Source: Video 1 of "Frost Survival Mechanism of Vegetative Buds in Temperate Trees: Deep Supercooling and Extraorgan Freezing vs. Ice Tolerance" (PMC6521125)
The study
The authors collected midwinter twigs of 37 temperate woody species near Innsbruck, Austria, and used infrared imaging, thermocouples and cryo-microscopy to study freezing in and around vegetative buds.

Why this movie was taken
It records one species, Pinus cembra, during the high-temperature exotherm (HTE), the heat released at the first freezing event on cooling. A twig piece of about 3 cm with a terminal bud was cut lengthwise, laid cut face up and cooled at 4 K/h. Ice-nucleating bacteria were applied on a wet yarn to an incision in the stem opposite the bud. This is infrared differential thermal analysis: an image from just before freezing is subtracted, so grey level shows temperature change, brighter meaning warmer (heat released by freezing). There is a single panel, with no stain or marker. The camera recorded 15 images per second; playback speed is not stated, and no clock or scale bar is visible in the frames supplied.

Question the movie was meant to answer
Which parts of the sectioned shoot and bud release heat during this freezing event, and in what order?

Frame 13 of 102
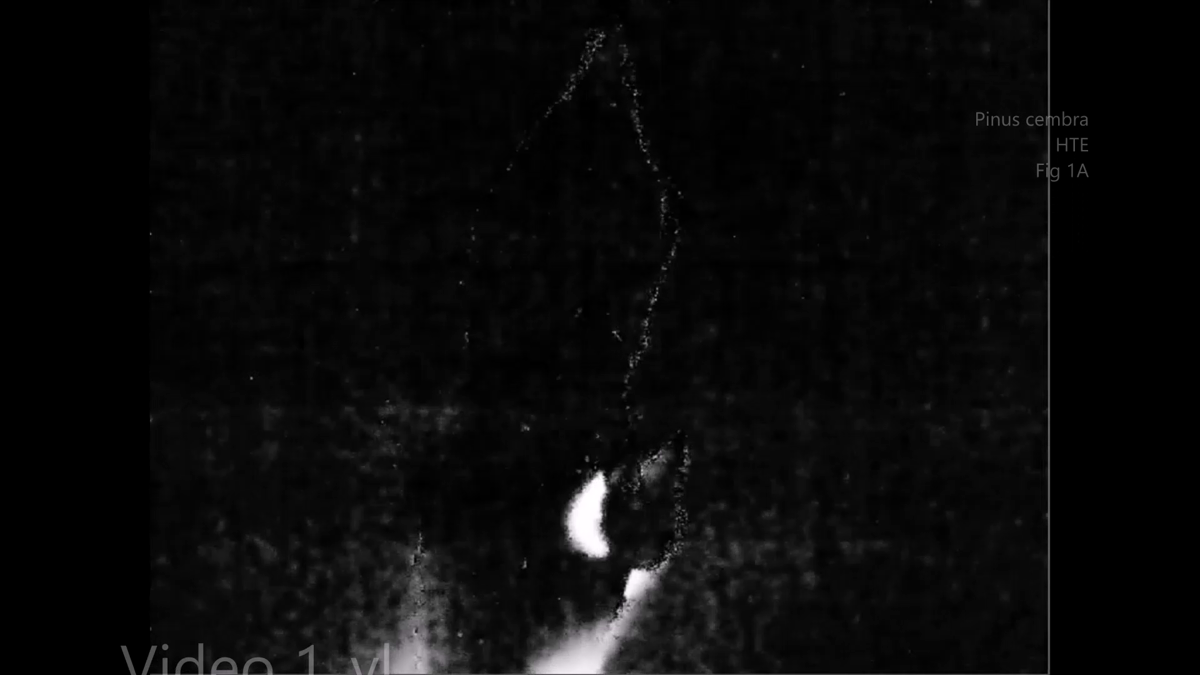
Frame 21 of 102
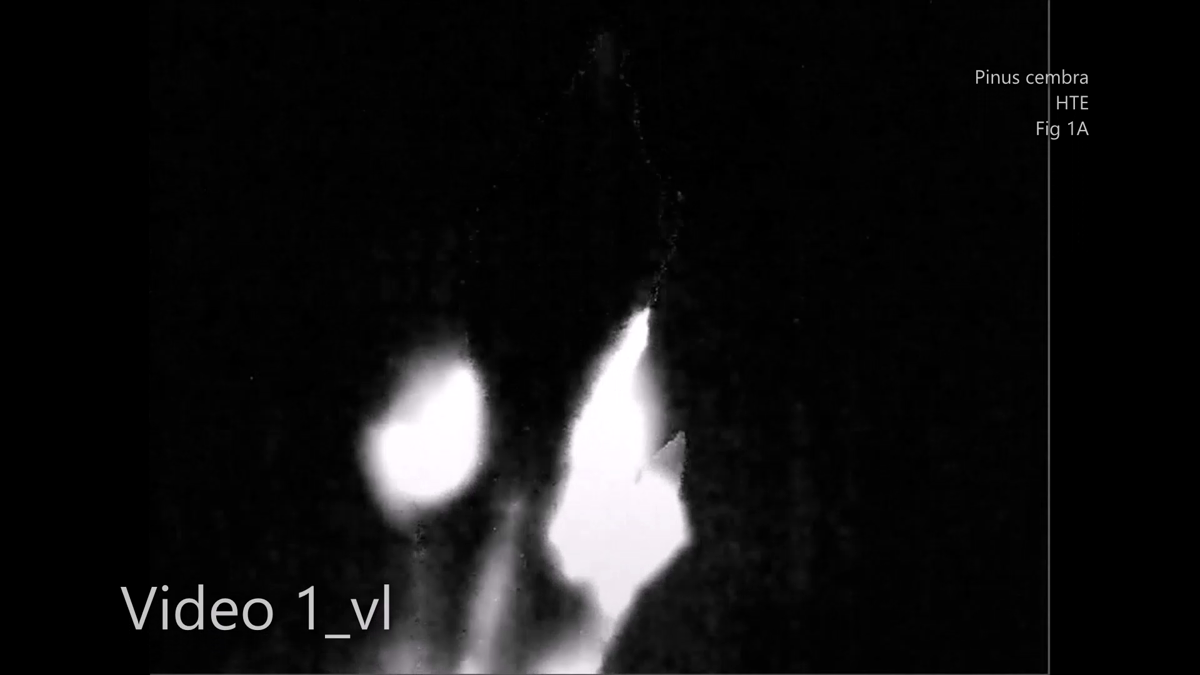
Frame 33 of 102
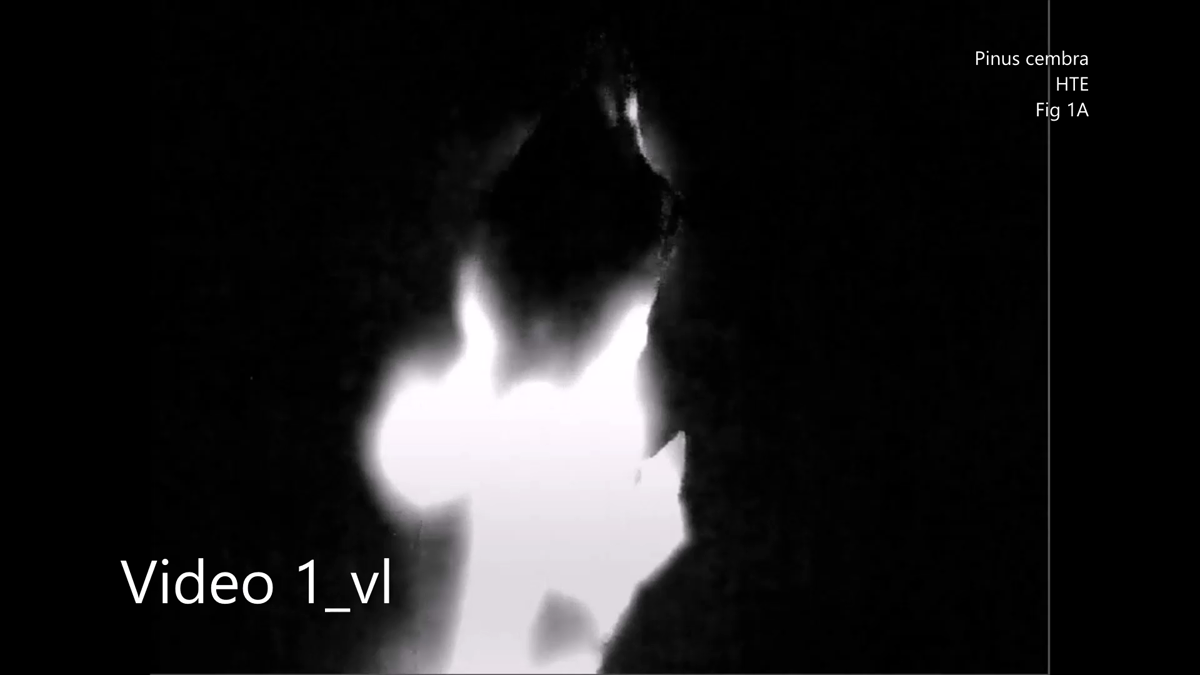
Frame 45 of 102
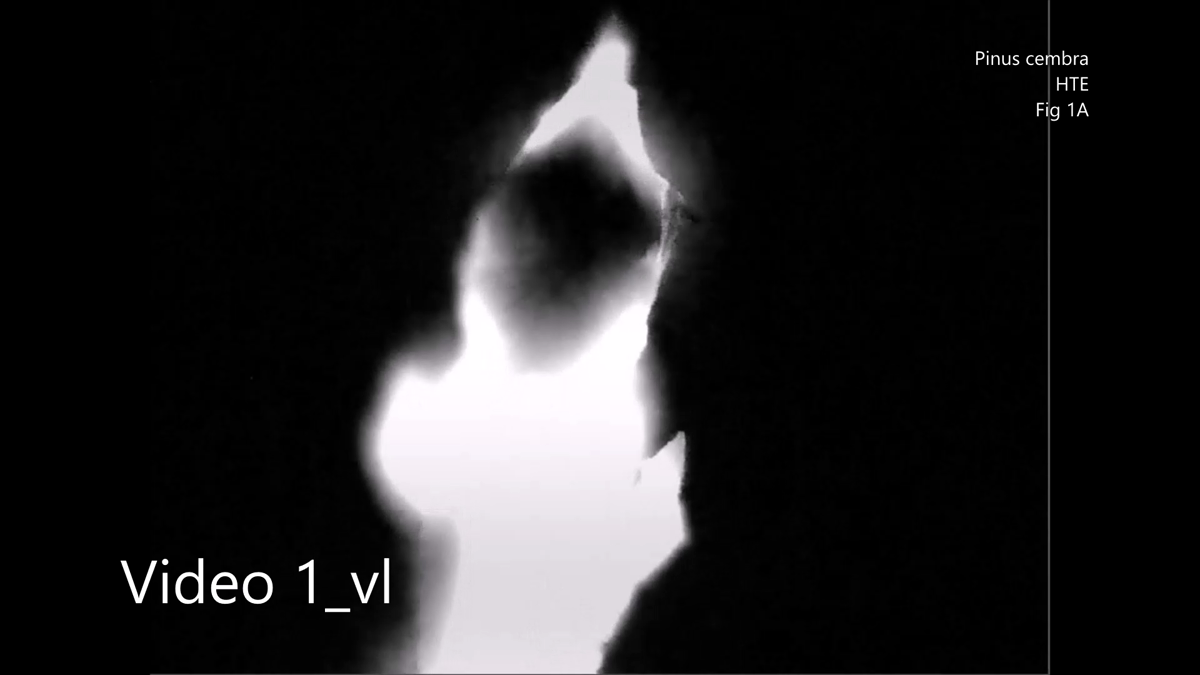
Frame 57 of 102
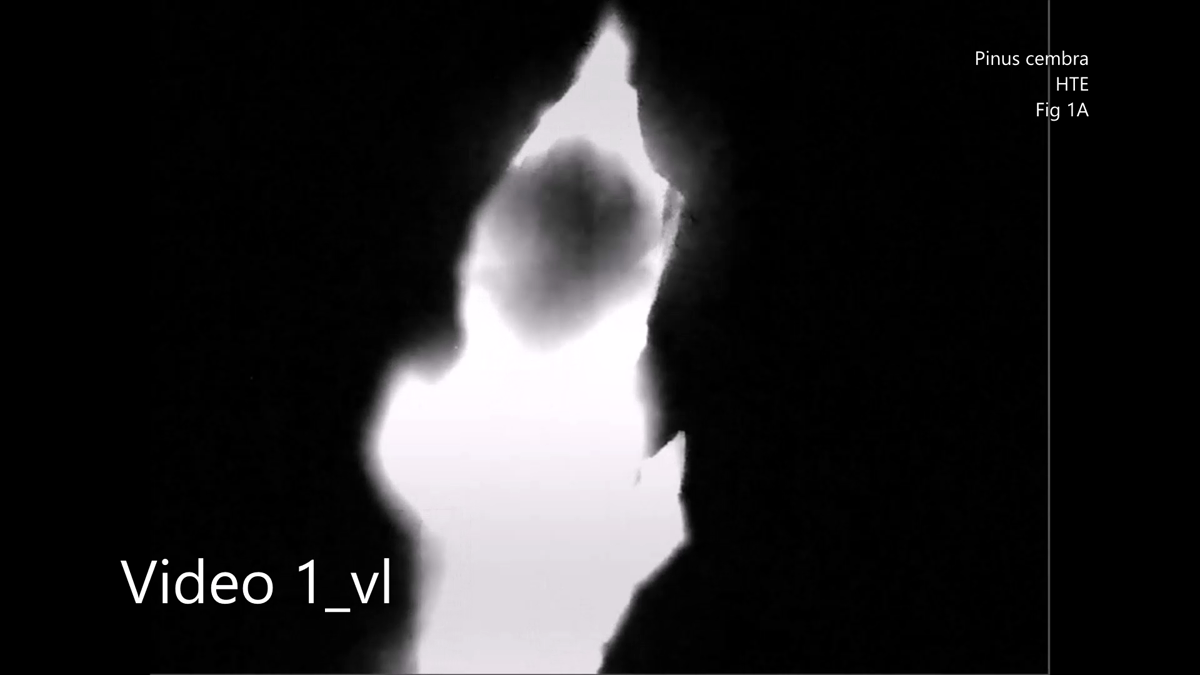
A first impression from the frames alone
The fast axis front stops in a dome below the embryonic shoot, in a pine genus reported to lack a crown barrier. Seen: the axis goes from a faint streak (24) to saturated (27). The rounded top then hardly moves through 30-38, while the tip scales freeze and heat spreads above it only as a soft gradient. Established (cited in the notes): spruce has an ice-blocking crown, pines are reported to lack one, and Pinus cembra buds were listed as tolerating extracellular ice. Inference: some structural or chemical property at this level stops or strongly slows ice without a classic crown, for example dense or dry cell walls, a break in xylem continuity, or air-filled spaces.

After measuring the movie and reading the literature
Fast freezing flash fades below pine's embryonic shoot
In one sectioned Swiss stone pine bud, the rapid flash of freezing heat in the stem axis fades out at the base of the embryonic shoot, which then warms slowly from all sides, so the movie alone does not show whether or when ice entered it.

The decisive test is missing: nobody has located ice in this bud, no pine anatomy or cryo-microscopy is shown, and only one pine movie exists. What follows concerns one bud and one freezing event.

When the shoot freezes, heat appears first in side scales, then in the stem axis, then in the tip scales, and last in the embryonic shoot between them. The reader claims that the axis front stops in a dome below that shoot and that something there blocks or slows ice.

The slow-down is real. Across 15 columns the mid-level contour creeps at 2.3-5.2 pixels per frame above the dome. In the 12 columns where a speed below could be measured, all slow at least three-fold, seven at least five-fold. Single-step jumps fall from 187 grey at y=400 to 24 at y=320, and no pixel in the shoot region jumps by more than 33. But 'stops' is too strong. Contours keep creeping, the change is graded over 60-80 pixels and weaker on the flanks, three axis columns show no clean upward front, and the still-looking outline is the edge of display clipping. By eye, the dome sits near the top of the pale stem axis.

Whether ice enters the shoot cannot be read from the grey levels. A passive model, heated only from the observed edge, fits best with apparent diffusivities of 60-70 px2/frame in pine and 70-80 in a birch bud reported to be ice-free. So pine needs no heat source that birch does not need. Against this, the apparent value is about three times textbook tissue on my estimated scale; a tissue-like value would need an internal source, a local regression left a positive intercept, and residuals are not random. Immediate ice with weak heat release remains possible.

The comparison movies help partly: birch contours come to rest, pine contours do not, but pine is heated from all sides.

The authors print the dark shoot in Fig 1A at +2 and +2.5 s, yet write that ice immediately enters and that pines lack a crown. Their cryo-microscopy and DTA figures show no pine. Survival to -75 C without an LTE suits ice tolerance, but persistently supercooled buds also lack an LTE.

Bud-base or pedicel barriers are known in spruce, cranberry and heather. I infer, untested, that fast ice follows mature xylem and slows where it ends. What is new is the measured slow-down in this pine bud and the doubt it casts on reading its brightening as ice.

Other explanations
1) Ice invades the shoot at once but releases little or slow heat (about 0.35). For: authors' reading, no LTE, LT50 -75.2 C, positive intercept. Against: no step exotherm; passive heating suffices as in birch.
2) A specialised ice barrier at the dome (about 0.15). For: location at the bud base. Against: slow-down is graded, weaker on the flanks; pine contours keep moving while birch level-120 stays at y=400-410 over frames 54-118, although pine is heated from all sides; no anatomy shown.
3) Fast ice runs in mature xylem and slows where it ends, no specialised barrier (about 0.5 as cause of the speed change; compatible with 1 and with the best explanation). Photo agrees by eye only; xylem was not examined.
4) Display artefact (under 0.1): clipping makes the dome outline, but unclipped contours slow too.
5) Freezing from the hidden underside, or effects of the cut: not testable; authors say sectioning made no major change, data not shown.
Probabilities of 1-3 overlap.

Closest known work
Nearest: PMC6521125 (source, opened): same movie, read as immediate ice entry without barrier. Left as new: the measured slow-down in one bud, and the test that its later brightening needs no heat source beyond that of an ice-free birch bud.
PMC5725666 (opened, passages): Picea abies bud with bowl-like ice barrier; says Pinus lacks crown tissue. Same location of stop, different genus, demonstrated supercooling.
PMC9115472 (opened, passages): cranberry bud-base ice barrier by thermal video, with non-functional vascular tissue and pectin as candidates.
PMC5025027 (opened, passages): Calluna pedicel barrier despite intact xylem, anatomy shown.
PMC4249714 (opened, passages): review listing P. cembra and P. mugo buds as tolerating extracellular ice; opposite expectation, no front dynamics seen.
PMC5024006 (opened, passages): ice propagation in conifer stems, no buds.
Ide et al. 1998 and Price et al. 1997 on pine buds, cited by the source, were not read.

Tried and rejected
Laplacian regression for diffusivity: R2 <=0.15, could not separate source from conduction. Level-20 arrival map: dominated by early noise. Grey-scale gamma 0.6-2.2 for pine: trade-off between diffusivity and source persists (birch output was cut off, birch was run at gamma 1 only). Display gain as cause of the stall: rejected for frames 26-44. Proof of internal freezing from high apparent diffusivity: rejected because birch shows the same. My earlier statement that the shoot's steps are near noise was wrong: without the early frames they are about 19 grey against 1.6 background, so they are real slow warming. Searches 19-21, 28, 29, 32, 37 found no front measurement in a pine bud.

